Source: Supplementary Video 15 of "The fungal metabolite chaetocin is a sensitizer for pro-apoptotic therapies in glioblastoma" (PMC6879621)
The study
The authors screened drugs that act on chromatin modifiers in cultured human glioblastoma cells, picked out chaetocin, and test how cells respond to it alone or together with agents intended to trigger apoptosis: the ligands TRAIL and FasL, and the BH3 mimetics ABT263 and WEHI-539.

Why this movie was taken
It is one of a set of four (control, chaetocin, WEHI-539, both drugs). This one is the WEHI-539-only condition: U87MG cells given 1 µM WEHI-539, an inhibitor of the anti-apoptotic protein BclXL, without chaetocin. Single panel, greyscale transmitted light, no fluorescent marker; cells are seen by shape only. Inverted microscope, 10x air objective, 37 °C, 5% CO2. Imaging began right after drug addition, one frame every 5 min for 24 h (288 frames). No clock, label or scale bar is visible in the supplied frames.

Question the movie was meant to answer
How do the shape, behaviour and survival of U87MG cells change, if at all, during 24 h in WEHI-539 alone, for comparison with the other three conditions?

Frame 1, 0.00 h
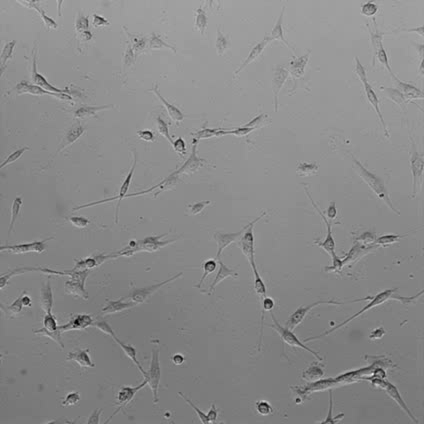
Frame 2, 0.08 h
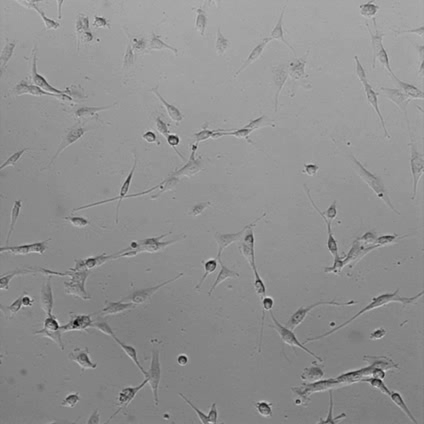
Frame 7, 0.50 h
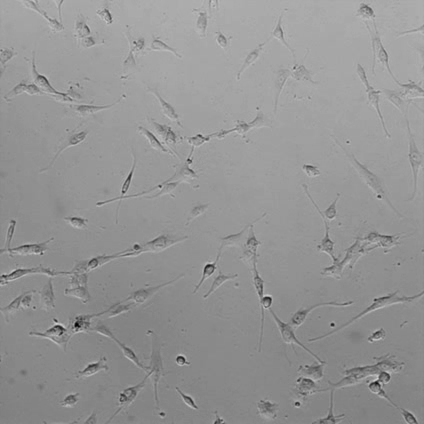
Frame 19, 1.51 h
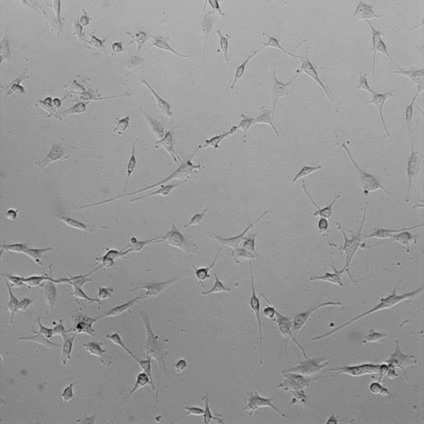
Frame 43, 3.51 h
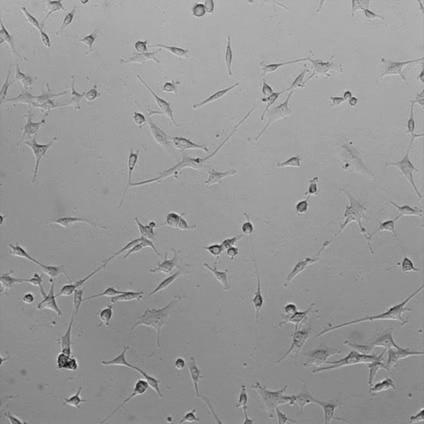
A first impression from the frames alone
Small dark sphere rides on the same strand for 24 h and looks internalised midway. Frames: a small dark sphere sits on a spread cell's process at 0.00 h. A sphere of the same size can be picked up on that strand in nearly every sampled frame to 24.00 h, as cells move and exchange contacts. From about 10.95 to 13.7 h, and again at 16.39 to 17.81 h, it looks like a dark-rimmed ring within a spindle cell body. By 18.9 to 20.5 h it lies at a cell margin or strand junction. Inference: a live cell may carry, partly engulf and fail to digest an apoptotic body, or may release it again. It could also simply sit on top, and the ring could at times be a nucleus with its nucleolus. The notes saw the sphere only as a predated dead fragment.

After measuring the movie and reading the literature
Dead-cell-like particle rides on glioblastoma cells all day
In one movie, one small dark sphere, probably a leftover from a dead cell, stays with moving brain-tumour cells for 24 hours and passes over a cell body and out past its edge again, which fits sticking to the surface better than being swallowed, though this could not be tested directly.

First, what could not be done. Whether the sphere is inside or outside a cell needs optical sections or a corpse label; neither exists here. My numerical inside/outside scores failed, and the automatic track in my first version slipped onto the soma edge in many of frames 132-238. Those frames now rest on reading every 5-min image by eye around hand-placed anchors.

Fragments of dead cells in a culture must be handled by surviving tumour cells, which are not specialised phagocytes. In the WEHI-539 movie one small dark sphere can be followed for the whole 24 h (1 sphere, 1 movie). For 11 h it sits on processes and junctions while neighbours touch and leave. It then stays with one spindle cell. Over the soma at frames 155-167, it hangs below the cell as an almost complete disc at 170-182; by 192 it lies over the soma and looks like a ring until 217; by 220 it is protruding again, and it ends at the soma tip. That makes three clear crossings of the outline; earlier ones at 147-155 are less clear. The first proposed 'inside' window is therefore only partly inside.

Its half-maximum radius is 2.25 px at start and end, 2.5 outside the soma and 3.0 over it. There is no net shrinkage, hence no sign of digestion, but radius and darkness do vary with position, which counts mildly against calling the object optically unchanged. The ring look also appears while the sphere protrudes, so a ring is not evidence of uptake.

Surface adhesion with passive sliding is the simplest account (about 75%). A phagosome that bulges at the edge or is released is possible (about 18%): the ring stays central for about two hours, and a thin membrane cannot be seen at 10x. That the sphere is an apoptotic body is inferred, since it predates the film.

A similar riding sphere was followed in 2 of 5 other movies opened, one untreated and one with ABT263 alone; neither showed repeated crossing. So riding does not need WEHI-539, but rates were not compared.

The source text passages, Fig. 3 including K-L, and Supplementary Fig. 4 report viability and cell number only. The nearest opened paper shows astrocytes attaching, dragging and storing corpses for days, many merely attached at first (PMC3312890). What remains is one long example of a familiar behaviour.

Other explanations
(1) Taken into a phagosome at some stage and bulging or released: about 18%. For: central ring for about 2 h (191-217). Against: fast crossings, ring look also outside, no net shrinkage.
(2) Different spheres joined: about 5%. For: automated tracking failed in part of 132-238. Against: no second similar sphere enters the strip window, and 5-min steps are short.
(3) Ring is nucleus plus nucleolus: about 2%. Against: ring is continuous with the protruding sphere at 190-192 and 217-220.
(4) Identity other than apoptotic body (bead, dust, small live fragment): about 10%, independent of position; no marker.
(5) Caused by WEHI-539: not tested for frequency; similar riding in one control sphere makes it unnecessary.

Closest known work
Nearest opened: PMC3312890 (passages). Astrocytes in culture attach to dead cells by their processes, drag them to the soma, engulf and store them; at day 1 many corpses were attached and 35% of BrdU+ corpses inside, and ingested ones were still undegraded after 2 more days. Same: glial cell, process attachment, slow handling. Differs: primary astrocytes that do not migrate; uptake proved by confocal and TEM. It warns that corpses that look attached can be inside.
PMC3728300 (opened by passages): CD14 confers rapid tethering of apoptotic cells on non-myeloid cells; short binding assays.
Search abstracts only, not opened: PMC10276914 (astrocytes degrade dead neurons incompletely), PMC5712531 (non-professional phagocytes are less efficient), PMC12229499 (efferocytosis in glioblastoma, by macrophages).
Left as new: only a 24 h single-object example on migrating U87MG cells, n = 1.

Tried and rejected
LoG tracker with 7 px radius lost the sphere at 124 on; 12 px radius slipped to the soma edge in many of frames 132-238 (found through). Hence the stricter tracker's agreement is not independent proof and is withdrawn. A template built on the slipped track was contaminated; a radial template drifted onto other cells, with frames 1-147 all disagreeing. Scores of inside versus outside and ridge distance (8-9 px outside, 12 px over soma, the reverse of the expected order because it often measured other edges) failed and are not used. Automated search for similar spheres mostly returned whole cells, so no frequency by treatment is given.

